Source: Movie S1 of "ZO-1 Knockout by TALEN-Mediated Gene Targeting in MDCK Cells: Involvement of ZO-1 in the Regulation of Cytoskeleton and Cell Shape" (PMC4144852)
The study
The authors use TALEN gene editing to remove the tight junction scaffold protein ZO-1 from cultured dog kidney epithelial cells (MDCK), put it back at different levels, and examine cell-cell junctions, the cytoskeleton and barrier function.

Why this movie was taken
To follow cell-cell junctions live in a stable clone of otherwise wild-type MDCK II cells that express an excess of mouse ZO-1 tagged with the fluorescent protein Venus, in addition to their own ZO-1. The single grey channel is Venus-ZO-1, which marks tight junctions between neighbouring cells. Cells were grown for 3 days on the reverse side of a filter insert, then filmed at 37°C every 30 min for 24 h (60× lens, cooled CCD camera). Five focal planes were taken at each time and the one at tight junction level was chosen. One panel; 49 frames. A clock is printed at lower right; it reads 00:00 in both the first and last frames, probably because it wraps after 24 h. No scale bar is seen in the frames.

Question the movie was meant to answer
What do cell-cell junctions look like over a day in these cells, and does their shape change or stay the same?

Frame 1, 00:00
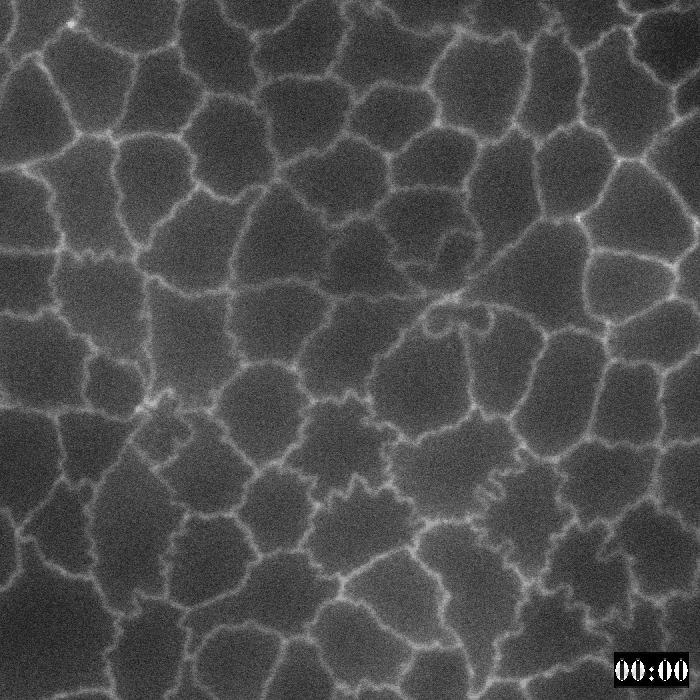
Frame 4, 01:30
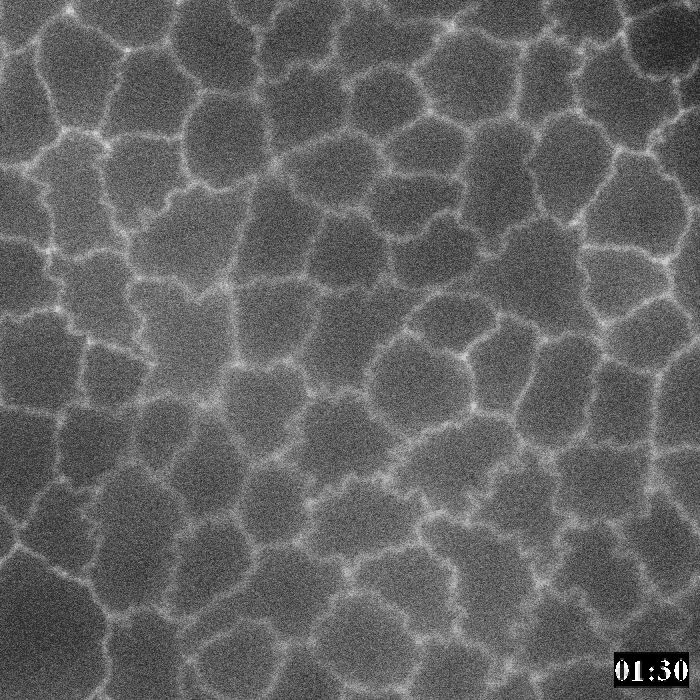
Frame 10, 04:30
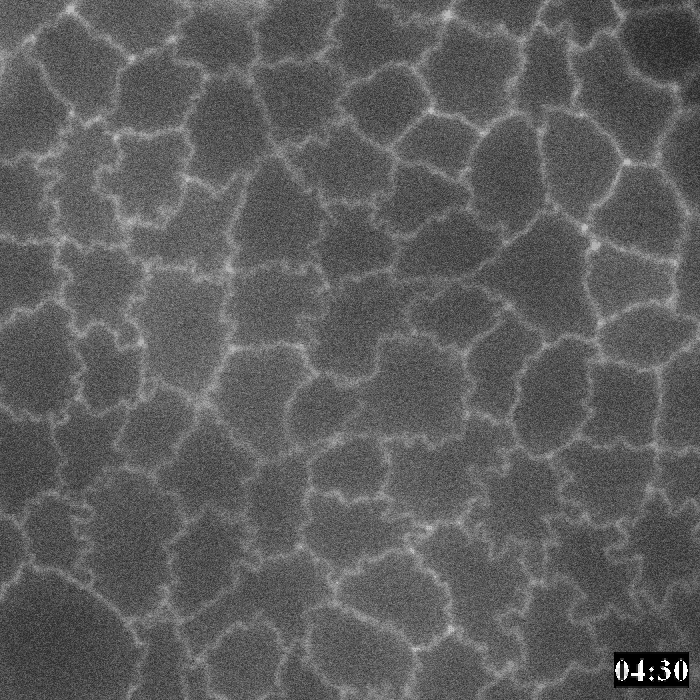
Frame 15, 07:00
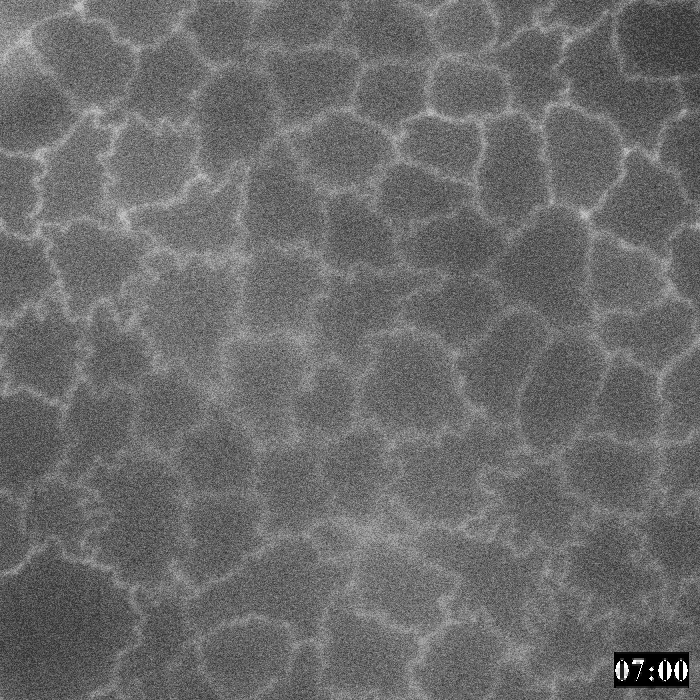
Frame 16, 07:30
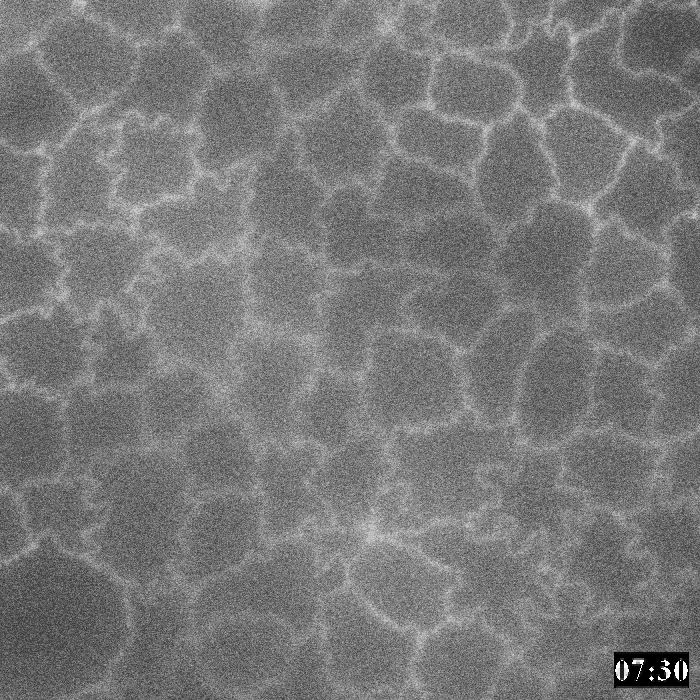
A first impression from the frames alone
Junction folding drifts upward over the day, with a strong regional gradient. Frames show gently arched borders at upper left at 00:00, scallops by 02:30-04:30, lobes by 10:30 and intricate interlocking at 24 h, while upper-right borders keep returning to smooth. The earlier notes put typical border excess at about 4% at the start and 15% at the end. The background predicts neither a steady rise nor a gradient within one clone. Blur would flatten borders, so focus cannot explain the rise. Excess ZO-1, sheet maturation, crowding, light exposure or uneven expression could each cause it (inference).

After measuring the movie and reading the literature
Cell borders crumple over a day, unevenly
In one filmed patch of kidney cells carrying extra ZO-1, the lines where cells meet become steadily more crooked over 24 hours, which the authors already reported, and one corner of the patch stays the least crooked throughout, for an untested reason.

Tight junctions in MDCK cells are not straight lines, and the amount of the scaffold ZO-1 influences how crooked they are. The first reader noted that borders in this excess-ZO-1 clone fold more during the day, with a strong regional gradient. The material is one field of one clone, with no parental movie, so causes cannot be tested here.

The rise is real. I divided each border's path by its straight chord in all 49 frames. The whole-field index goes from 1.06 at 30 min to 1.28 at 24 h, and median excess from 4.5% to 15.5%. Of cells tracked from frame 5 to 44, 20 of 21 rose; from frame 1 to 24, 25 of 28. Four other segmentation settings agree. Matching early frames to late noise does not raise the index, and blur lowers it. Sharper late frames could add a few hundredths.

Borders lengthen without the cell polygons growing: total contour rises 16% and total chord is level. Some measurements hint at crowding: chord falls in two quadrants, and cells tracked to frame 44 lost 8% of their area. But a cell's rise is unrelated to its area change, and 8 of 8 cells that kept their area still rose.

The regional claim is partly right. The upper right is the least folded in 5 of 5 time groups, and this survives a test that keeps spatial clumping (p 0.005-0.041, before allowing for choosing the quadrant). It also holds in late frames of matched sharpness. But border-level tests are uneven, and late differences from the lower right are not significant. The upper left is strongest only late; the lower right leads first and plateaus. The upper right also rises, from 1.07 to 1.17.

The paper already states the main result: zigzag 'gradually increased' over 24 h in this movie, and Fig 10B shows the same field, smoother corner included. It does not measure the movie or mention regions. Later work shows forced ZO-1 raises tortuosity in wild-type MDCK, needing cingulin.

Best explanation: the excess-ZO-1 zigzag shape developing as the sheet ages, at different paces in different cells (about 0.65). Ordinary maturation is the main rival (about 0.2). Cell brightness correlates weakly with folding, with a sign that changes, so no dose conclusion follows. The finding is sound but mostly known; the numbers are added, and the smoother corner needs more fields.

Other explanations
1. Ordinary maturation of any MDCK II sheet, not needing excess ZO-1. For: controls have some zigzag (Fig 5A; Fig 7 DMSO). Against: only that fixed excess-ZO-1 clones are far more zigzag. The deciding test, a parental movie, does not exist. About 0.2.
2. Crowding or shrinkage buckling borders. For: chord falls 8% in UL and 12% in LR; LR area falls 11%; tracked cells lost 8% of area by frame 44. Against: rise is unrelated to area change (rho -0.07, p=0.77, n=21; also 0.03, 0.17, -0.09, -0.20 over other spans); 8 of 8 cells that kept at least 95% of their area to frame 44 still rose, as did 19 of 21 over frames 1-24; total chord level. About 0.05 as main cause.
3. Photodamage or other imaging stress. For: repeated five-plane imaging for 24 h, no unexposed control. Against: fixed, unfilmed Hi clones have the same shape. Untested. About 0.05-0.1.
4. Focus, noise or tracing artefact. Rise: below 0.03. Gradient: about 0.1; regional defocus does depress single quadrants (LR in frames 33-35; LR width 3.2 px over frames 33-40).
5. Regional Venus-ZO-1 dose as cause of the gradient. Sign of the brightness correlation changes; not properly testable without calibrated intensity. About 0.15.
6. Actomyosin differences between regions. Blebbistatin reduces border curvature at control/knockout boundaries (Fig 7); nothing in the movie reports myosin. Untested.

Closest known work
Nearest: PMC4144852 (source, opened): same rise, same field, in words. Left as new: the numbers, level total chord, and the regional pattern in one field.
PMC10202830 (opened at passages): exogenous ZO-1 or cingulin raises the zigzag index in WT MDCK; ZO-1 does not rescue it in cingulin knockouts. Fixed cells, no time course.
PMC12346661 (opened at passages): same index; NM2B knockout leaves tortuosity unchanged. Fixed cells.
PMC11795292 (opened at passages): tight junction ruffling in Caco-2, reversible, dependent on MLCK and ROCK. Trigger is integrin-targeted nanowires.
PMC8695537 (opened at passages): junction length per area rises as Caco-2 sheets mature, with more and smaller cells; here cell number changes little.
Van Itallie 2009 (ZO-1 knockdown straightens tortuous borders): known only through the source paper's discussion, not opened.

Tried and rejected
First watershed without merging split cells in late frames, discarded. Noise as source: rejected. Blur as source: rejected, wrong sign. Crowding: total chord level and no relation to area change, despite falling chord in two quadrants. My first draft put contour growth at about 20%; that was the rise in the ratio, and the measured contour growth is 16%. My first draft also called the regional pattern only a shifting patchwork; the toroidal-shift test shows UR consistently lowest, so that was narrowed: only the strongest quadrant shifts. Fixed top-bottom gradient: correlation of cell index with y falls from 0.66 to 0.09. Venus brightness as predictor: sign changes. Late hairpin borders are sometimes cut short or merged, so late values are approximate. Literature searches covered open-access titles and abstracts only.

